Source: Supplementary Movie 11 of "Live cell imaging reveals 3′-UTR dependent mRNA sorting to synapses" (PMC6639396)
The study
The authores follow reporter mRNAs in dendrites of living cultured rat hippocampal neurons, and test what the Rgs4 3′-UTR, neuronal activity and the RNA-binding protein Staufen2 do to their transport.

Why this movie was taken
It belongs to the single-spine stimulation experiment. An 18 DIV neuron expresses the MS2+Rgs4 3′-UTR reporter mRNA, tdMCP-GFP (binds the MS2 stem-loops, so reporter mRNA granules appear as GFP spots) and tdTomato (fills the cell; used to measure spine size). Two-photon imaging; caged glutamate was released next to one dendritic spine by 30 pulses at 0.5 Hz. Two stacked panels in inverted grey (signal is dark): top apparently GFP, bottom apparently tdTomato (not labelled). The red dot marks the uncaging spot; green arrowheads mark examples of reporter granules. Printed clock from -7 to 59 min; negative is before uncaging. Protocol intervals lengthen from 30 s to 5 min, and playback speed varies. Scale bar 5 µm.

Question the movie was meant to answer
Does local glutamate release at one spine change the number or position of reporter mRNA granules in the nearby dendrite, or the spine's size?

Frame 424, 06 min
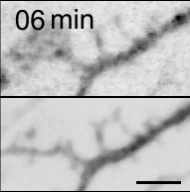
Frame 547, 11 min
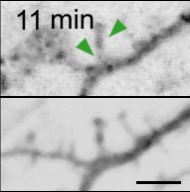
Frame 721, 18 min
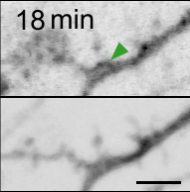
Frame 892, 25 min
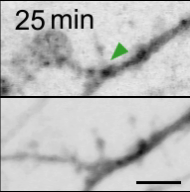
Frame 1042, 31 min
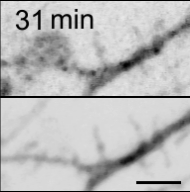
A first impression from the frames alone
Granules gather near the spine base only about ten minutes after uncaging, stay for minutes and leave. Seen: no strong GFP spot occupies the base before uncaging or in the first ten minutes after. Spots then appear beside or at it from 11 min, strong signal lies beneath the spine from 19 to 27 min without matching tdTomato, and it is diffuse at 28 min. Inference: the delay fits a slow signalling step, such as phosphorylation of an RNA-binding protein or local actin change, that weakens transport and then decays. Chance passage or a general pause at the fork is equally open in one cell.

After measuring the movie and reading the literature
RNA spots revisit a stimulated spine's base late
In one neuron (one spine, no mock control), reporter-RNA spots were absent from a stimulated spine's base for the first ten minutes, were seen in 8 of 9 images from 19 to 27 minutes and were back in all 3 images at 45 to 55 minutes; a spot stayed as long at an unstimulated place nearby, so the cause of the timing is untested.

What is missing comes first: this is one spine in one neuron, and no other opened movie has uncaging. Mock stimulation, neighbouring spines, receptor block and an MS2-only time course could not be examined, so cause is untested.

The observation is partly confirmed. I reduced the movie to 48 distinct images and scored GFP spots in a 1.3 µm disc following the spine base, after subtracting tdTomato contrast. The base holds no strong spot in 11 images before uncaging or 11 images at 2-10 min. It holds one in 4 of 8 at 11-18 min, 8 of 9 at 19-27 min, 1 of 6 at 28-40 min and 3 of 3 at 45-55 min. The main block and the return survive changes of threshold and disc size; the start at 11 min does not (0/8 to 7/8). The firm onset is 18-19 min. 'Then leave' describes only the first episode.

Some evidence favours a local change. Occupancy rises by 0.62 at the base, but by no more than 0.22 at five shaft positions. Other evidence goes against the reading. The fork stem, 2.7 µm away, holds a spot in all 11 images before uncaging, so a stay of minutes needs no stimulus; its later loss (-0.58) is as large as the base's gain, leaving relocation open. Nearby shaft is occupied in 4 of 9 images in the main block, and shaft about 5.9 µm away in 4 of 6 images at 28-40 min. Base spots shift and vary, and at one image a minute they cannot be called one granule. With two or three arrivals, no p-value is secure.

Imaging also changes at the uncaging break, but strong spots begin well after it.

The paper shows recruitment, not this sequence. Fig. 5 and Supplementary Fig. 8 give example images at 10 and 55 min, and counts within 5 µm at 40-45 min, with no gain for MS2 only. The nearest opened paper reports BDNF granules accumulating transiently at spine bases within 15 min of chemical LTP (PMC10914971). Plasticity also stalls other mRNAs near spines, and unstimulated mRNPs rest with heavy-tailed times. Only the minute-by-minute sequence at this one spine is new; the most relevant beta-actin uncaging paper could not be opened.

I infer ordinary traffic and pausing, perhaps with the paper's recruitment added (60%). Delayed capture is possible (28%), but the empty images at 35-40 min followed by a return do not suit one decaying signal. Phosphorylation and actin have no evidence here.

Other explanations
(a) Stimulus-triggered capture at the spine base after a delay: about 28%. For: the base-specific gain; the paper's mean gain of about 3 granules within 5 µm for MS2+Rgs4 (5 dendrites) but not MS2 only (6 dendrites); BDNF granules at spine bases within 15 min of chemical LTP. Against: one spine, no control; equal stay at an unstimulated site; empty at 35 and 40 min then back, which a signal that simply decays does not predict. RNA-binding-protein phosphorylation and actin are wholly untested.
(b) Resident stem granule moves to the base: about 7%. For: stem falls 11/11, 6/11, 2/8, 2/9, 0/6 as the base fills; net changes -0.58 and +0.62. Against: no continuous track, an 11-18 min interval when both are mostly weak, and the stem is partly lost as the dendrite drifts (the stem disc is capped at the field edge, so its distance falls from 2.7 to about 2.0 µm and late discs overlap).
(c) Imaging artefact or changed projected volume: about 5%. For: the break at uncaging. Against: strong spots begin well after it, are not mirrored in tdTomato, and GFP pixel noise is flat.
(d) A structural pause point at the fork: not separable from the main explanation here.

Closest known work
Nearest opened: PMC10914971 (passages): after chemical LTP most BDNF mRNA granules become stationary and transiently accumulate in the shaft at spine bases within 15 min, then in spines at 30 min. Same place, similar timing; differs in mRNA, global stimulation, and being a population result. Left as new here: only the minute-by-minute sequence at one uncaged spine with the Rgs4 reporter, n = 1.
PMC6639396 (source, passages and figures opened): same experiment, recruitment at 40-45 min with MS2-only control; no base time course.
PMC8020670 (passages opened): chemical LTP or mGluR-LTD stalls three mRNAs and enriches them near spines; cites beta-actin capture after uncaging. Global stimulation, endogenous mRNAs.
PMC5783941 (passages opened): heavy-tailed mRNP rests without stimulation.
PMC5098659 (Yoon 2016, beta-actin): not openable; known only by citation, and the likeliest place for a closer match.
PMC6669925 (abstract only): actin patches at spine bases position lysosomes; RNA not tested there as far as read.

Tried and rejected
Earlier shaft traces and windows mis-followed the fork or clipped spots; replaced by the disc. A check's window gave the base only 6/9 at 19-27 min and 1/3 at 45-55 min (threshold 35), because it misses spots above the shaft; reported as a less favourable result. The thin-branch zone x=62 is occupied 8/9 at 19-27 min and 9/9 later, but overlaps the GFP-only cloud, so is not usable as a control. The second thin-branch zone (x=35) is mostly empty (2/9 at 19-27 min). A persistence count in Movies 7 and 10 returned mainly annotation pixels and is not used. My spot count within 5 µm was 1.6 before, 1 and 4 at 40 and 45 min, 3.6 at 19-27 min (threshold 20): a rise, but below the paper's average of about 3 at its own time points, and strongly variable. My first draft gave the stem as 2.4 µm away; it is 2.7 µm before uncaging.

